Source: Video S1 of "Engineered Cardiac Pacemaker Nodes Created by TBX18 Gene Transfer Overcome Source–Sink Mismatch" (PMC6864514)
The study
The authors transduce neonatal rat ventricular myocytes with adenovirus carrying either GFP (control) or the transcription factor TBX18 (to make induced pacemaker cells), form them into spheroids of about 1000 cells, and test their spontaneous activity alone or with a layer of untransduced myocytes added.

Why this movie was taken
It belongs to a set of four calcium recordings (GFP or TBX18 spheroids, each with or without the added myocyte layer). By order this is probably the GFP control spheroid alone, but the file does not state the condition. Cells were loaded with the calcium dye Rhod-2 AM (greyscale, brighter when intracellular calcium rises) and recorded on about day 9 of culture. Single panel; yellow circles numbered 1 to 6 are regions chosen for measurement. Acquired at 67 frames per second; no clock is printed, and some frames appear to be repeated. The white bar is probably 100 µm, as in the matching figure.

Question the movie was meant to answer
Does intracellular calcium change over time without stimulation, and how does its timing compare between the numbered regions?

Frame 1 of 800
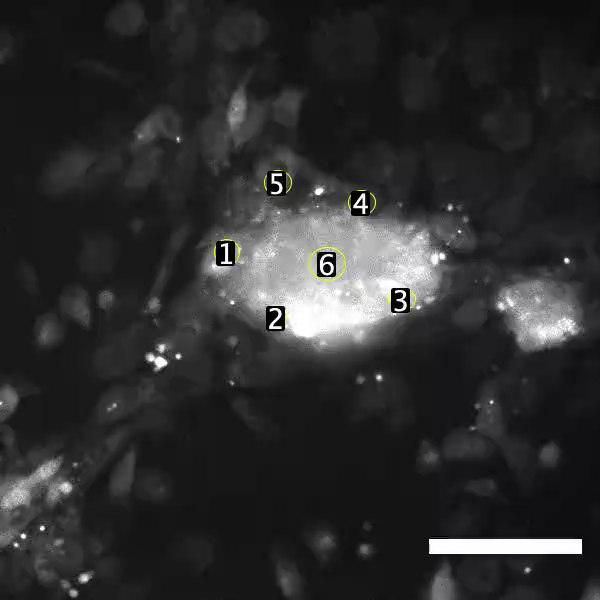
The spheroid is a compact aggregate of neonatal rat ventricular myocytes, about 150 µm long if the bar is 100 µm, and it rests among scattered, flatter cells, probably myocytes and fibroblasts that crawled out or attached separately. In such myocytes an action potential opens L-type calcium channels, the entering calcium triggers ryanodine receptors to empty the sarcoplasmic reticulum, and SERCA and the sodium-calcium exchanger then clear the cytosol. Gap junctions pass the depolarisation from cell to cell, so a well-coupled aggregate should fire almost as one. Neonatal ventricular cells often beat spontaneously even without TBX18, because their resting potential is less stable than in adults; a GFP control, if this is one, need not be silent. The recording asks whether Rhod-2 reports unprompted transients, and whether the rim (regions 1 to 5) and the core (region 6) rise together or in sequence.

For now the spheroid's cells hold dye, most intensely along the edge between regions 2 and 3, while regions 4 and 5 lie over a thinner, dimmer margin. That gradient probably reflects tissue thickness, uneven loading or damaged, calcium-overloaded cells as much as signalling. One frame cannot separate resting calcium from a transient in progress, so this serves only as a reference.

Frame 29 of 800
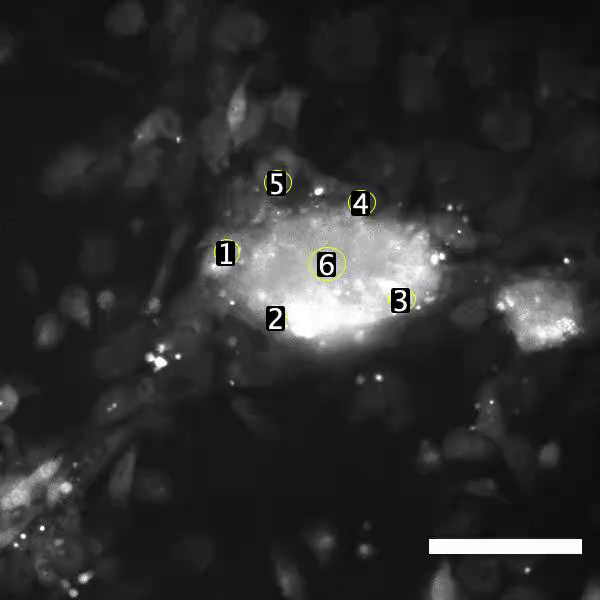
The spheroid appears to be at rest over this interval. Rhod-2 signal neither rises nor falls beyond frame-to-frame flicker at the rim or core, and the tissue does not visibly shorten. At 67 frames per second this covers about 0.4 s, or less if frames are repeated. Calcium transients in neonatal rat myocytes typically rise within tens of milliseconds and decay over a few hundred, so one under way at the start should have shown some decay by now. The first frame therefore probably captured diastolic calcium, with SERCA and the exchanger balancing leak.

The steady intense edge between regions 2 and 3 now fits thickness, dye loading or chronically high calcium better than a passing transient, although near-saturated signal there could hide a small rise. A pause this short is compatible with slow spontaneous beating as well as with quiescence, so it does not yet show whether these cells can pace themselves.

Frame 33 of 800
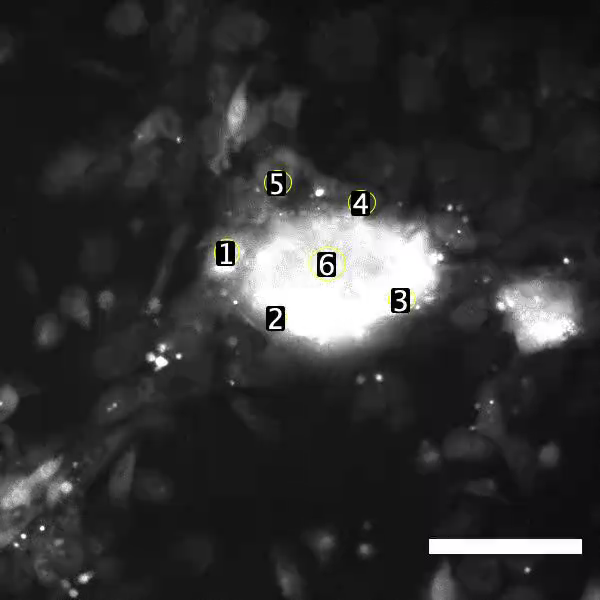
The spheroid fires its first spontaneous calcium transient. Rhod-2 signal climbs across the core (region 6) and beside regions 1, 2 and 3 within about 60 ms, or less if frames repeat, so much of the tissue has depolarised almost together. That speed fits an action potential spreading through gap junctions and triggering sarcoplasmic reticulum release in each myocyte; diffusing calcium would be far slower. The core and the margin just inside region 4 brighten first by a small margin, with regions 1 and 3 slightly behind, but such differences are near the time resolution and do not locate a leading site.

Region 1 responds strongly on its inner side, rising by about a third of its resting signal or more. Region 4 straddles the edge: tissue just inside it fires, whereas its outer side does not. The thin margin around region 5 has begun a smaller, slower rise, and a spindle-shaped cell beyond it fires as well. Flat signal in cells beside that spindle argues against scattered light. The separate cluster stays near rest as the core first rises, then brightens a frame or two later, consistent with conduction through dim connecting cells. One beat cannot exclude coincidental firing. An inward shift of the rim between regions 1 and 2, already about 2 µm, marks contraction beginning.

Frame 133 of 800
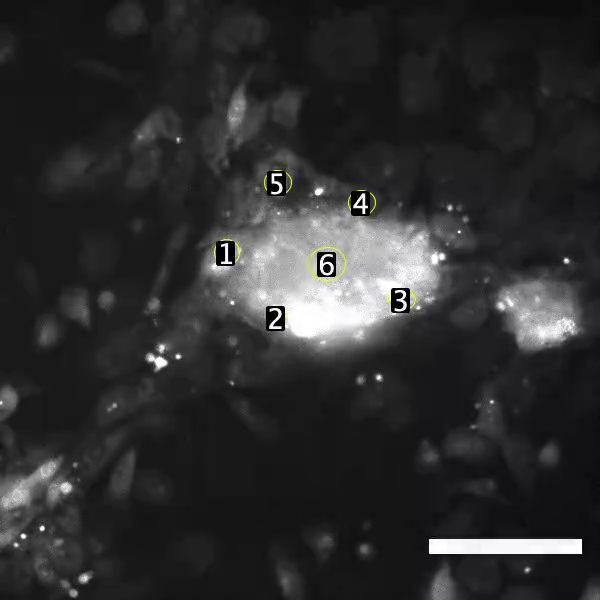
The spheroid's myocytes clear the calcium released by that first beat and return to rest. Rhod-2 signal in the core (region 6) falls by about half in 0.18 s and three quarters in 0.3 s from its peak, then more slowly, and settles near its pre-beat level by about 1 s (less if frames repeat). The fast phase probably reflects SERCA refilling the sarcoplasmic reticulum, helped by the sodium-calcium exchanger; the slower tail could be residual extrusion or dye unbinding. The neighbouring cluster fades over a similar period, whereas the thin margin around region 5 and the spindle-shaped cell beyond it peak later and fade more slowly. Those cells may handle calcium more slowly, or more of their dye may sit in mitochondria, where Rhod-2 transients in rat myocytes are slower than in the cytosol (PMC8818789).

The rim between regions 1 and 2 pulls inward by about 2.6 µm, reaching its peak about 0.1 s after the upstroke, and is mostly relaxed by 0.25 s, while roughly half the calcium signal remains. Relaxation therefore does not wait for the dye signal to recover; Rhod-2 probably lags free calcium, or force drops once calcium falls below the level the myofilaments need.

No second transient is evident during the roughly 1.5 s since the upstroke, so this pause exceeds recovery itself. Firing is either slow or irregular; one beat cannot distinguish these.

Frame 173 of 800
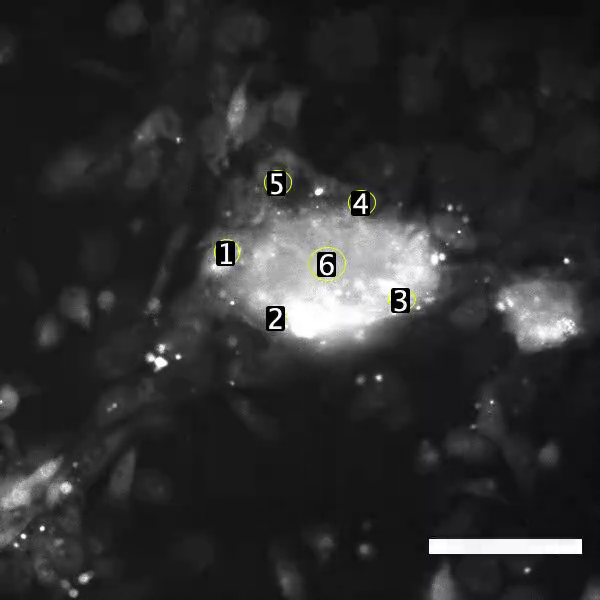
The spheroid stays in diastole, and no second beat arrives. Rhod-2 signal in the core (region 6), the rim and the neighbouring cluster shows no new rise over about 0.6 s, and the rim holds its relaxed position. A whole-tissue transient like the first, which took up to a second to clear, would have been visible.

The quiet interval since the upstroke is now about 2.1 s (less if frames repeat). If the spheroid beats regularly, its rate is therefore probably below about 30 per minute. The cells have had ample time to recover, so the limit is probably the trigger: in ventricular-type myocytes, strong inward-rectifier potassium current holds the membrane negative, and any pacemaker current depolarises it only slowly. Calcium dye cannot show that voltage drift directly. No region shows a local calcium rise that might mark a leading site, although brief, small releases could go unseen. Slow pacing and irregular firing both remain possible.

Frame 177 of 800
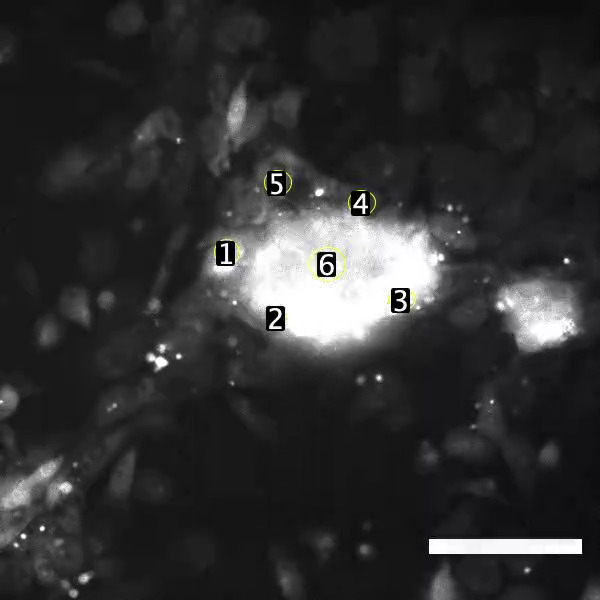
The spheroid fires a second spontaneous beat, about 2.1 s after the first (less if frames repeat), so the cells do re-excite themselves. That one interval corresponds to roughly 28 beats per minute; regularity needs at least one more.

Rhod-2 signal in the core (region 6) and beside regions 1, 2 and 3 jumps within about 30 ms, again fitting an action potential that triggers sarcoplasmic reticulum release across coupled myocytes. Regions 1 and 3 again run slightly behind the core, by about one frame. Tissue just inside region 4 fires while its outer side stays quiet, and the margin around region 5 and the spindle-shaped cell beyond it start another slower rise. That repetition makes a lasting local difference likelier than a one-off failure. These small offsets still do not locate a leading site.

The neighbouring cluster is near rest when the spheroid has already risen, then brightens within about another 30 ms. The same order in both beats makes chance firing less likely and supports conduction from spheroid to cluster, although a shared hidden driver remains possible. The rim between regions 1 and 2 starts to shift inward after the calcium rise, as expected for excitation-contraction coupling.

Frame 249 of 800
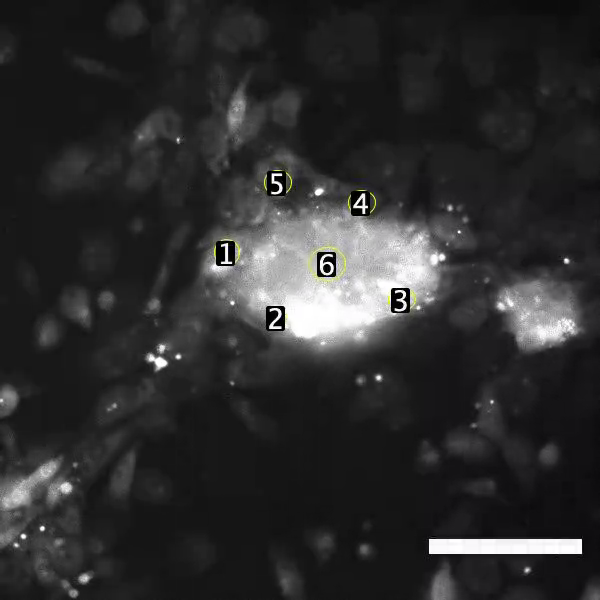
The spheroid's myocytes clear the second beat's calcium and return to diastole, repeating the two-phase recovery seen after the first. Rhod-2 signal in the core (region 6) drops most within about 0.2 to 0.4 s, then creeps down and is nearly level by about 1 s (less if frames repeat). The time course repeats, but the transient is smaller: its peak rise is about a tenth lower in the neighbouring cluster and about a quarter lower in the spindle-shaped cell beyond region 5. Less stored calcium may have been released, or the dye may be responding less after illumination; Rhod-2 alone cannot separate these.

Recovery is not uniform. The outer edge beneath regions 2 and 3, which is not saturated, falls faster than the core, the margin inside region 4 falls more slowly, and the thin margin around region 5 is slowest. These cells may differ in reuptake or in where they hold dye. The neighbouring cluster fades at about the core's pace. The rim near region 1 pulls in as far as in the first beat and eases back outward, consistent with unchanged contraction and relaxation.

No third beat appears within about 1.1 s, as expected if the 2.1 s interval holds; regularity remains untested.

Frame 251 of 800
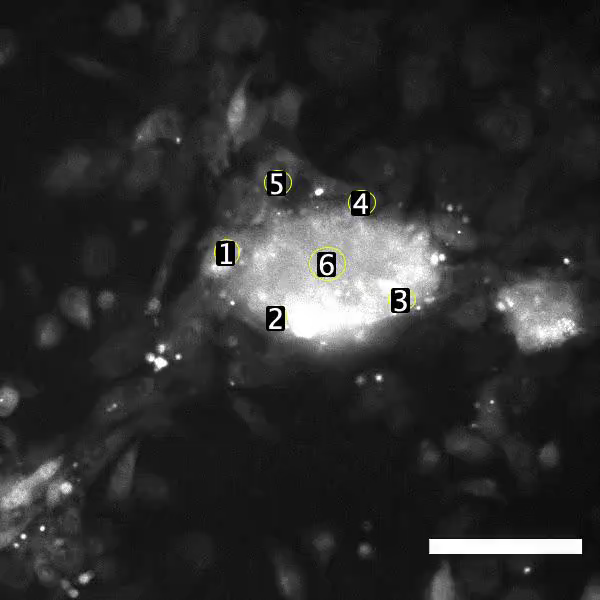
The spheroid's myocytes remain in diastole, with no third beat starting over these 30 ms or so (less if frames repeat). Rhod-2 signal in the core (region 6), at the rim and in the neighbouring cluster stays near its recovered level, and the tissue edge does not shorten. The earlier upstrokes brightened the core clearly within a similar time, so a comparable transient should have shown. The finer speckle now seen across the tissue, including non-beating areas, is probably a video-compression refresh rather than local calcium release.

About 1.1 s have passed since the second upstroke. Cytosolic calcium has largely recovered, yet the cells have not re-fired, which again suggests that slow drift toward threshold, rather than calcium clearance, sets the pause. That remains an inference, because Rhod-2 does not report voltage. If the first interval repeats, the next beat is due in roughly another second.

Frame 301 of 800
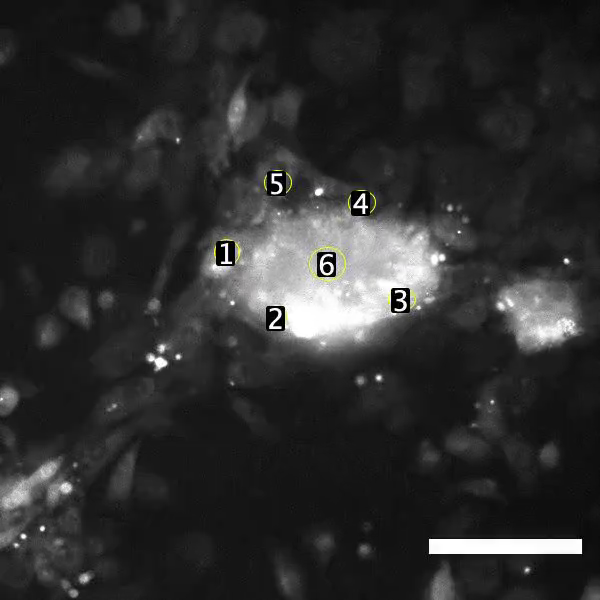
The spheroid stays in diastole for a further 0.75 s or so (less if frames repeat), with no third beat. Rhod-2 signal in the core (region 6), along the rim and in the neighbouring cluster holds near its recovered level, and the rim does not shorten. A full transient takes far longer than 0.1 s to clear, so one is unlikely to have come and gone unnoticed.

About 1.9 s have now passed since the second upstroke, still just short of the first 2.1 s interval. Calcium shows no visible gradual climb ahead of the next beat. That is compatible with a slow membrane-driven drift to threshold, but small subsarcolemmal releases, which contribute to pacing in sinoatrial cells, would probably be lost in this thick, bright tissue. Regular firing therefore remains possible but untested, with the next beat due in about 0.2 to 0.3 s if the interval repeats.

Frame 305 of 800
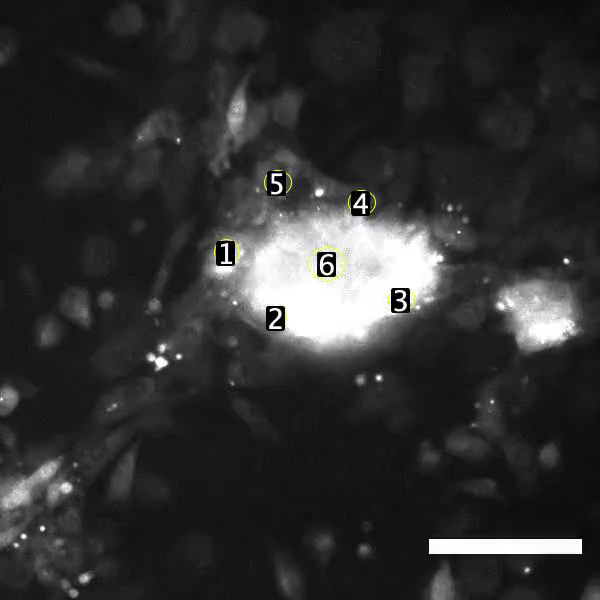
The spheroid fires a third spontaneous beat, about 1.9 s after the second (less if frames repeat), so its cells re-excite themselves repeatedly but not with clockwork timing. This interval is roughly 0.2 s shorter than the first, putting the rate near 31 beats per minute. Small changes in diastolic drift or threshold could explain the difference, though repeated frames could distort it.

Rhod-2 signal surges across the core (region 6) and beside regions 1, 2 and 3 within about 30 ms, again fitting coupled excitation and sarcoplasmic reticulum release. Where the signal is not saturated, the core and the margin inside region 4 are ahead of regions 1 and 3 and the outer edge beneath regions 2 and 3, by roughly 20 ms. The same order in three beats hints that excitation enters from the core or the region 4 side, but slower local release would look similar. The margin around region 5 again begins a smaller, slower rise.

The neighbouring cluster is still at rest when the core first rises and has fired about 30 ms later, for a third time, strengthening the case for conduction or a shared driver over chance. A spot between regions 1 and 2 shifts inward as contraction begins.

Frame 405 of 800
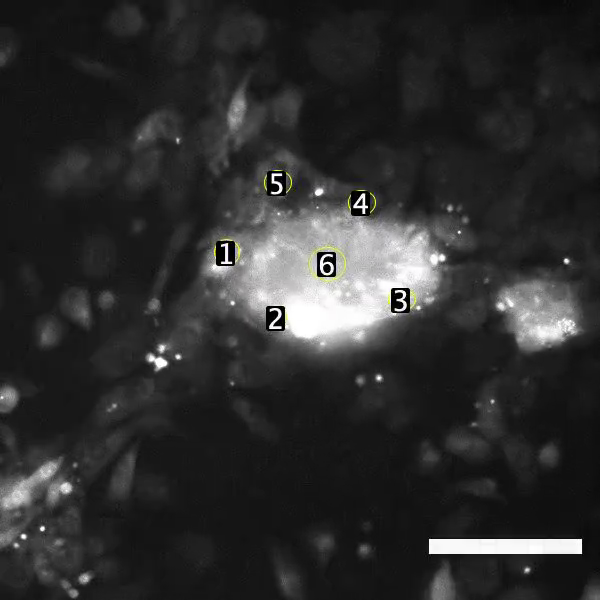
The spheroid's myocytes clear the third beat's calcium and settle into another long diastole. Rhod-2 signal in the core (region 6) falls most within the first 0.25 to 0.35 s, declines more slowly, and is almost level by about 1 s (less if frames repeat). Three similar time courses suggest that reuptake and extrusion cope at this slow rate.

Two slow trends are appearing. The transients are shrinking: the neighbouring cluster's peak rise is now about 15% below the first beat's, and the spindle-shaped cell's beyond region 5 about 30% below. The resting core signal has also crept up by about 3%. Distant cells that do not visibly beat brighten by a similar percentage, so the resting rise probably reflects dye or illumination as much as calcium overload. The rim between regions 1 and 2 still pulls in just as far and then relaxes, which argues against a large loss of activating calcium.

Small bright puncta persist in the core as the surrounding signal falls. They may be dye trapped in mitochondria, where Rhod-2 can collect, or in damaged cells, so part of the resting signal is probably not cytosolic calcium. No fourth beat appears by about 1.5 s after the upstroke, still short of the earlier 1.9 and 2.1 s intervals.

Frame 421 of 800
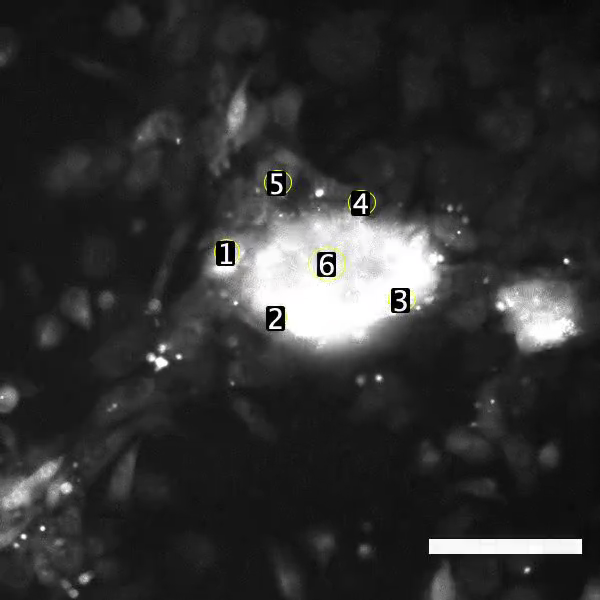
The spheroid fires its fourth spontaneous beat, about 1.7 s after the third (less if frames repeat). The three intervals now run about 2.1, 1.9 and 1.7 s, so the cells are speeding up from roughly 28 to 35 beats per minute. Three intervals could shorten in order by chance. If the trend is real, diastolic depolarisation is probably steepening, perhaps through warming, illumination stress or inward exchanger current as the sarcoplasmic reticulum loads; Rhod-2 cannot separate these.

Calcium in the core (region 6) is flat until the upstroke, then gains most of its rise within about 30 ms, together with regions 1, 2 and 3 and the margin inside region 4. The margin around region 5 rises less and more slowly, and the spindle-shaped cell beyond it fires too. The neighbouring cluster again trails: it has made only about a quarter of its rise when the core has made four fifths, then catches up within the next 30 ms. A spot between regions 1 and 2 shifts inward as contraction begins.

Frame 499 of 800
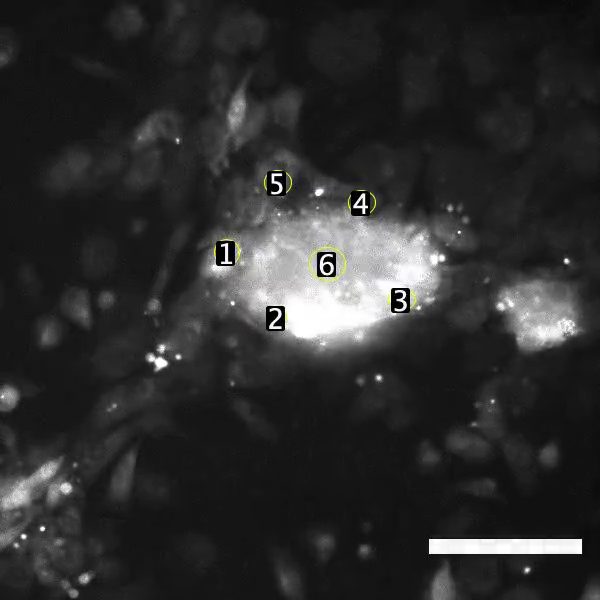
The spheroid's myocytes clear the fourth beat's calcium and return to diastole, even though this beat followed the shortest pause so far. Rhod-2 signal in the core (region 6) falls most within about 0.4 s, then creeps down and is nearly level by about 0.8 to 1 s (less if frames repeat). The time course is unchanged, so reuptake and extrusion appear to keep pace.

The transient is smaller again, with the neighbouring cluster's peak rise about a fifth below that of the first beat. The resting core signal stands a few percent above where the recording began. Distant cells that do not visibly beat have brightened by a similar percentage, so this cannot be read simply as diastolic calcium overload. Both trends could come from light acting on the dye; smaller releases after shorter pauses could also lower the peaks. Against weaker activation, the rim between regions 1 and 2 still shortens by the same distance before easing back outward.

Region 1 and the cluster fade with the core, while the margin around region 5 fades more slowly. No fifth beat appears by about 1.2 s after the upstroke. If the shortening is a real trend, the next beat should come within roughly 0.3 to 0.4 s; a longer pause would favour chance variation.

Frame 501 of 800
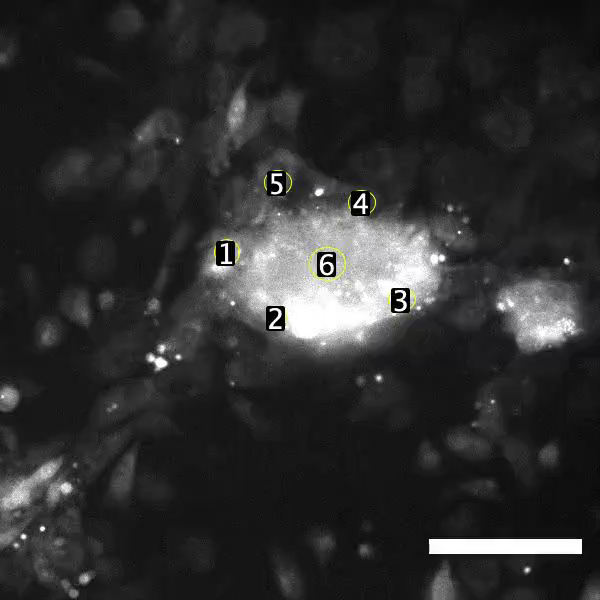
The spheroid's myocytes stay in diastole, with no fifth beat starting over these 30 ms or so (less if frames repeat). Rhod-2 signal in the core (region 6), along regions 2 and 3 and in the neighbouring cluster shows no upstroke, whereas earlier beats brightened the core clearly within a similar time, and the rim does not shorten. The slight change in texture also affects dim, non-beating cells and even the scale bar, so it is probably another video-compression refresh rather than calcium release.

About 1.2 s have passed since the fourth upstroke. The cells have cleared most of their cytosolic calcium but have not yet re-fired, which again fits a trigger limited by slow membrane drift, although Rhod-2 cannot show that voltage. So short a wait neither supports nor weakens the apparent acceleration; the timing of the next beat will test it.

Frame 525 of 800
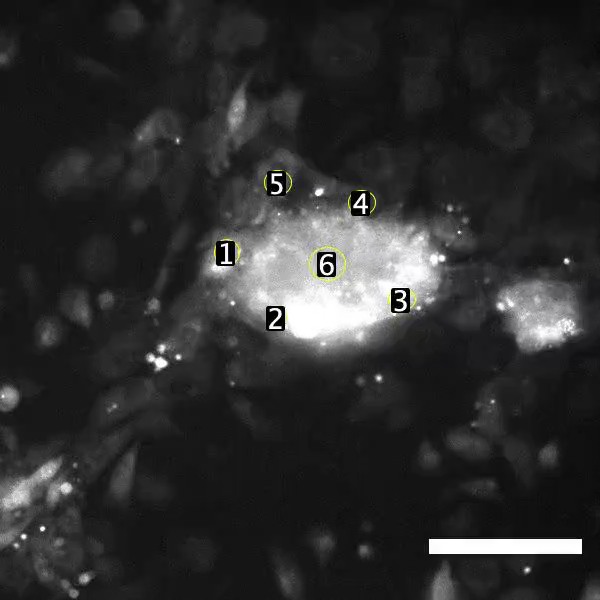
The spheroid's myocytes stay in diastole for another 0.36 s or so (less if frames repeat), and the fifth beat has not clearly begun. Rhod-2 signal in the core (region 6), along regions 2 and 3 and in the neighbouring cluster holds near its recovered level, without the surge that opened earlier beats, and the rim does not shorten.

About 1.6 s have now passed since the fourth upstroke. If the intervals had kept shortening by about 0.2 s per beat, the cells should have fired at roughly 1.5 s, so that steady acceleration is weakened, though only by a margin close to the timing uncertainty. The pause is still shorter than the preceding 1.7 s interval, so the rate could be levelling off or simply varying from beat to beat. Calcium again shows no visible climb before firing, which leaves the trigger, probably a slow membrane drift, hidden from this dye.

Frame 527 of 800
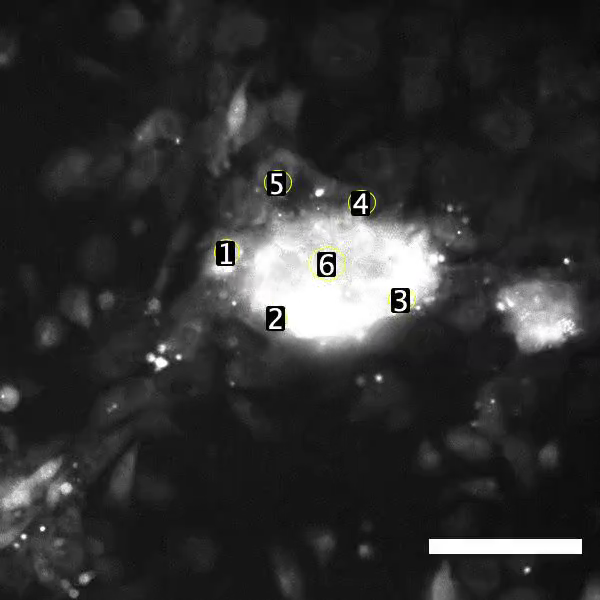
The spheroid fires its fifth spontaneous beat, about 1.6 s after the fourth (less if frames repeat). The intervals are now about 2.1, 1.9, 1.7 and 1.6 s, so its rate has risen from roughly 28 to 37 beats per minute. Four intervals in falling order make simple chance less likely. The cells probably reach threshold progressively sooner, with the gain perhaps levelling off; warming, light exposure or altered exchanger current could each contribute.

Rhod-2 signal surges across the core (region 6) and beside regions 1, 2 and 3 within about 30 ms, again fitting electrically coupled sarcoplasmic reticulum release. Region 2 and the margin inside region 4 are close to the core's timing, regions 1 and 3 slightly behind, and the margin around region 5 has begun a smaller rise. The neighbouring cluster has made a little under half of its rise while the core has made almost nine tenths, so it still trails the spheroid at this faster rate, although here the two overlap more than in the earlier beats. A spot between regions 1 and 2 is already about 1.4 µm inward as contraction begins.

